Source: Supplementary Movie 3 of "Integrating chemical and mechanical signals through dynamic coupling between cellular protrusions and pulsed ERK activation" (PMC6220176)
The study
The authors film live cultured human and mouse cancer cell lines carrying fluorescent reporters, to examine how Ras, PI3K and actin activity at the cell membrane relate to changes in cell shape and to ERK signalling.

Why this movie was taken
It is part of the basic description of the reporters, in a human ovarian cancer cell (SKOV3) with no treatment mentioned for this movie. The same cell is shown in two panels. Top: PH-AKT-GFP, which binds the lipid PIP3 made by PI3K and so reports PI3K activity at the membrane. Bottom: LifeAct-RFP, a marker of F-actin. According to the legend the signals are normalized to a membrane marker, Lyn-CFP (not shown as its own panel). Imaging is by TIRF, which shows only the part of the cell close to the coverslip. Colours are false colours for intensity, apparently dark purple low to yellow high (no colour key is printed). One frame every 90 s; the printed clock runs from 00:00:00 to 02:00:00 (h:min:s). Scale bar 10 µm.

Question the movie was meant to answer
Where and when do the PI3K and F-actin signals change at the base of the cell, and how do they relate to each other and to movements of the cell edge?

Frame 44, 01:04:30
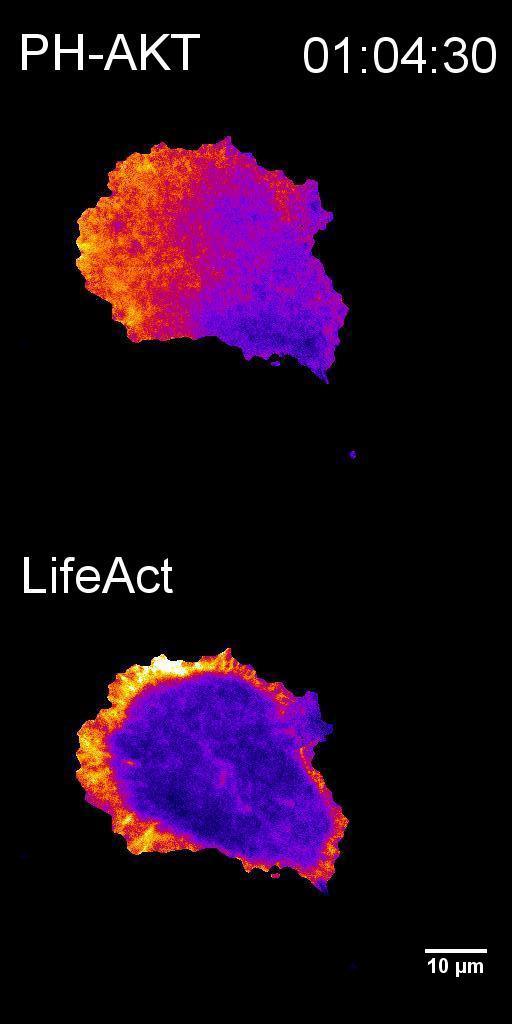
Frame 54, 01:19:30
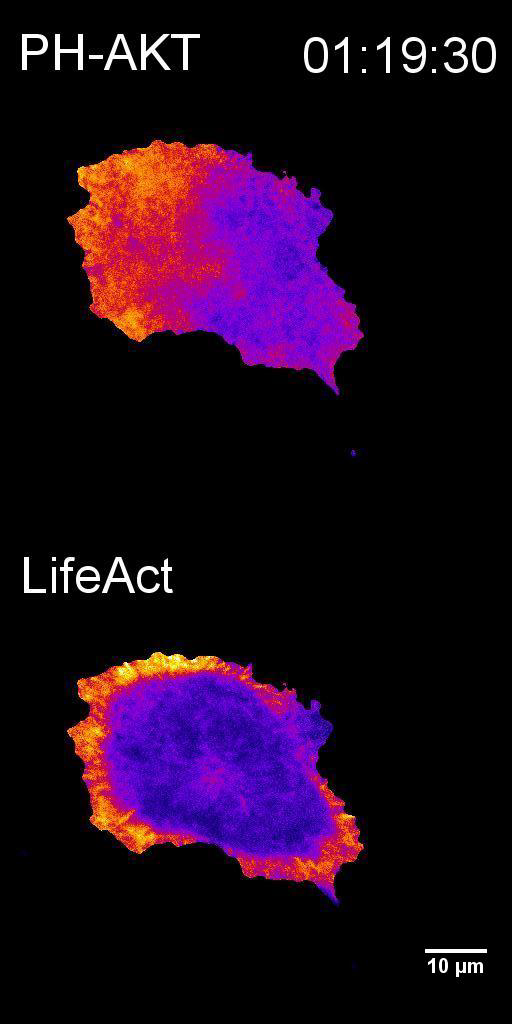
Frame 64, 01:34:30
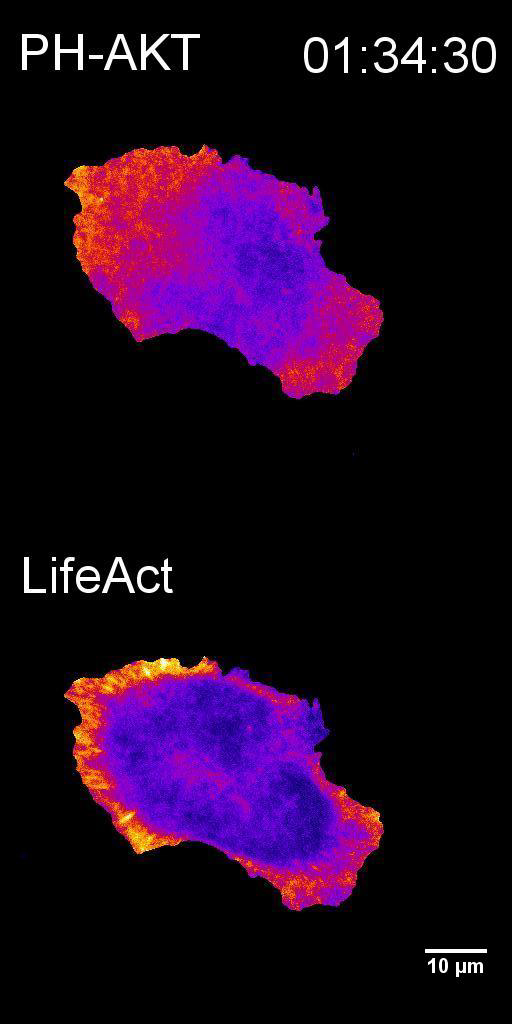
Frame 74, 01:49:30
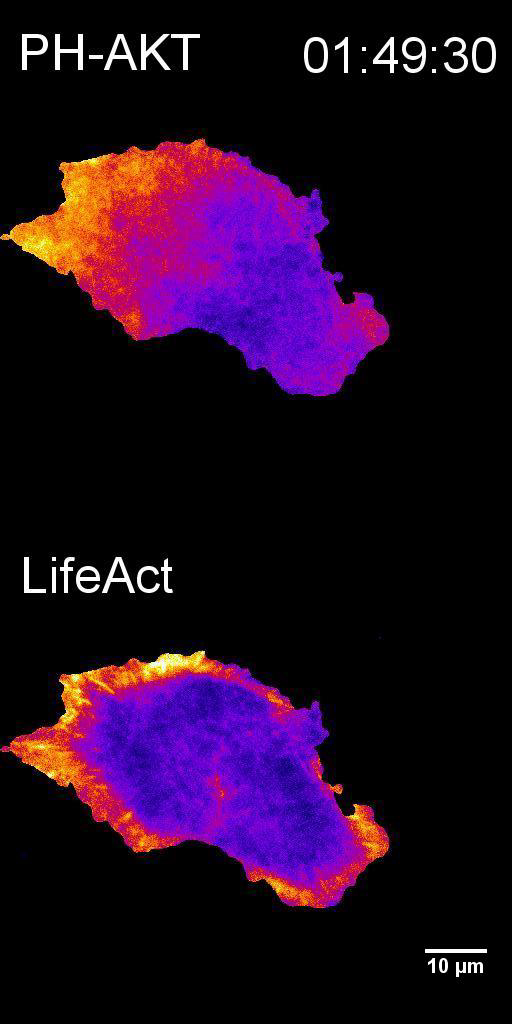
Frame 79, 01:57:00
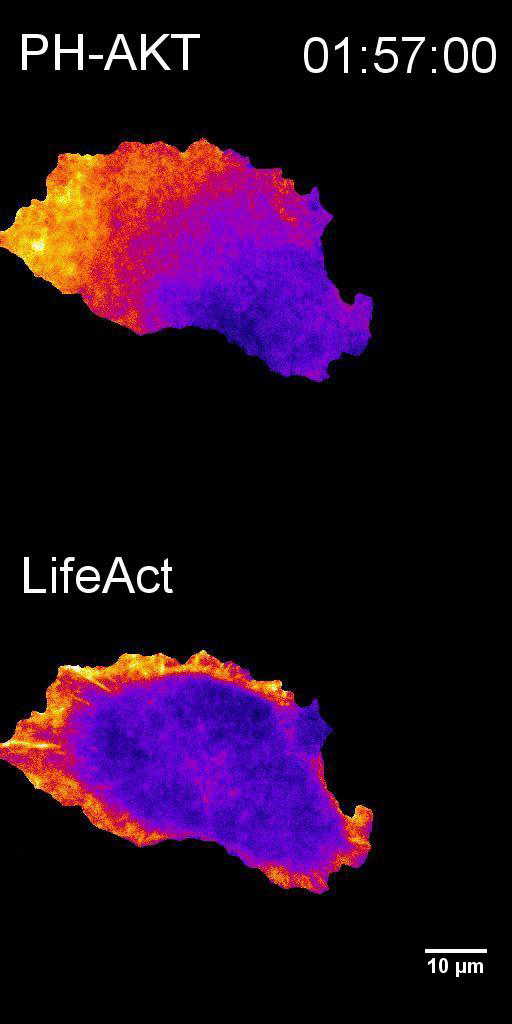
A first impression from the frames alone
A PIP3-enriched spot sits for nearly an hour at a front corner that barely moves. Seen: from about 01:01 a small PH-AKT enrichment recurs at the lower front corner, clear at 01:15-01:21 and still traceable at the end. The corner keeps nearly the same position while neighbouring edges advance, stall or bow inward, and LifeAct streaks sit there. The notes record the anchored actin but not the PIP3 spot. Established: integrin adhesions can recruit PI3K through FAK and Src, and negatively or positively curved edges can differ in signalling. Inference: this PIP3 may be adhesion- or curvature-linked and may not push the edge, giving a second class of PIP3 site with a different link to motion.

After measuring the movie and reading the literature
Fixed PI3K-reporter spot at a front corner
In one crawling cancer cell, a patch about 2 µm wide near a stationary corner keeps a PI3K-reporter ratio about 17% above its surroundings for an hour, but the movie cannot tell whether this is extra PI3K signal at an adhesion or a local feature of how the image was made.

What the claim lacks comes first: no raw channel and no adhesion marker exist for this cell, and no other movie offers an hour of PH:Lyn in a second cell. The spot is one spot in 1 of 1 cell, and its cause is untested.

Seen. From when the cell covers that piece of coverslip (about frames 39-41) to the end, PH:Lyn is above its surroundings in 41/41 frames, by about 17%, more than at any of 858 control sites. The patch is about 2 µm wide, drifts only 0.5 µm, and sits 0.5-2.7 µm inside a corner that stays put while the left tip runs off almost 20 µm. It is continuous rather than recurring.

Does it behave as a separate signal? Mostly not. Surrounding PH:Lyn falls from about 4.8 to 3.5 and the spot falls with it. Frame-to-frame memory of the contrast is near zero, whereas LifeAct:Lyn on the same pixels has clear dynamics by the same measure (0.75). Contrast is unrelated to local edge change. Two results go the other way: contrast weakens from about 1.20 to 1.15, slightly beyond the control range, and simulations show the test would miss half of slow 10% ramps or short pulses. So "constant" is too strong.

Is it an adhesion? It lies beside actin streaks, but the persistent streak has no PH enrichment (PH 0.97, LifeAct 1.43), and actin at the spot is locally low in frames 41-46. That weakens an adhesion account without excluding it, about 30%. Curvature fits poorly because the spot is off the edge.

Is it an imaging offset? The ratio image carries static texture (r=0.89 between half-hours), and the Methods passages read give no flat-field or background step. But the spot stands above that texture, drifts a little, and the texture is not a pure camera pattern. A Lyn dip alone is unlikely, since PH and LifeAct ratios move oppositely early on. About 45%.

The source neither mentions nor marks it: Supplementary Fig. 1f points to the left tip, and Supplementary Fig. 3 shows transient flashes. The source itself is the nearest opened work, with PI3K, actin and paxillin coinciding on protrusions. PMC3206032 and PMC8479871 are more distant. If the excess is PIP3, it is a new case of adhesion- or front-associated PI3K activity rather than a new class. Raw channels and paxillin co-imaging would decide.

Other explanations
(a) PIP3 raised by an integrin adhesion, about 30%. FOR: near-fixed to substrate, next to actin streaks and a stationary corner; the source reports paxillin on protrusions and FAK-dependent Ras-PI3K signalling. AGAINST: the persistent actin streak beside it has PH at 0.97 of its ring despite LifeAct at 1.43; LifeAct is locally low in frames 41-46. The needed test, paxillin with PH-AKT, cannot be run here.
(b) Lyn-CFP dip alone, under 10%. It would raise both ratios by the same factor, but PH and LifeAct move in opposite directions in frames 41-46 and correlate only r=0.20. Raw Lyn is missing, so it is unlikely rather than excluded.
(c) Edge curvature, about 5%. The spot is up to 2.7 µm inside the edge and keeps its place as the edge reshapes. Curvature itself was not measured.
(d) Noise, saturation or compression, under 3%: 41/41 frames positive; saturated fraction at most 0.1%.
About 10% is left for causes not listed.

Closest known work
Nearest opened: PMC6220176 (source, passages): PIP3, actin and paxillin coincide on protrusions, with FAK feedback to Ras-PI3K. New here: only an hour-long near-fixed PH:Lyn maximum at one corner of one cell, cause unknown.
PMC3206032 (opened in passages): integrin waves following ventral F-actin waves in mammalian cells, needing PI3K, with an integrin-PI3K-Rac loop suggested. Differs: propagating, no stationary PIP3 spot reported in the passages read.
PMC8479871 (opened in passages): PIP3 spiral centres pinned at the curved contact perimeter of actin-inhibited Dictyostelium. Differs: waves, amoebae.
PMC11079865 (abstract only): PIP3 waves guided by curvature. PMC2829041 (abstract only): model of integrin signalling at leading edges. My searches returned no matching spot, but they were few and returned mostly unrelated papers.

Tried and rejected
My first draft called the spot an artefact with unchanging contrast; a control run showed a small decline and limited test power, so that is withdrawn. Lyn dip alone: unlikely. Spot leading or following edge movement: no correlation. Additive debris: spot-minus-ring follows background (r=0.61) but only r=0.30 after detrending, so undecided. Pure camera pattern: texture decays and its best match shifts by (-2,6) px. First persistence scan of Movies 9 and 11 picked up the scale bar; repeated with it cropped out. Movie 6: difference images cannot show a static spot.

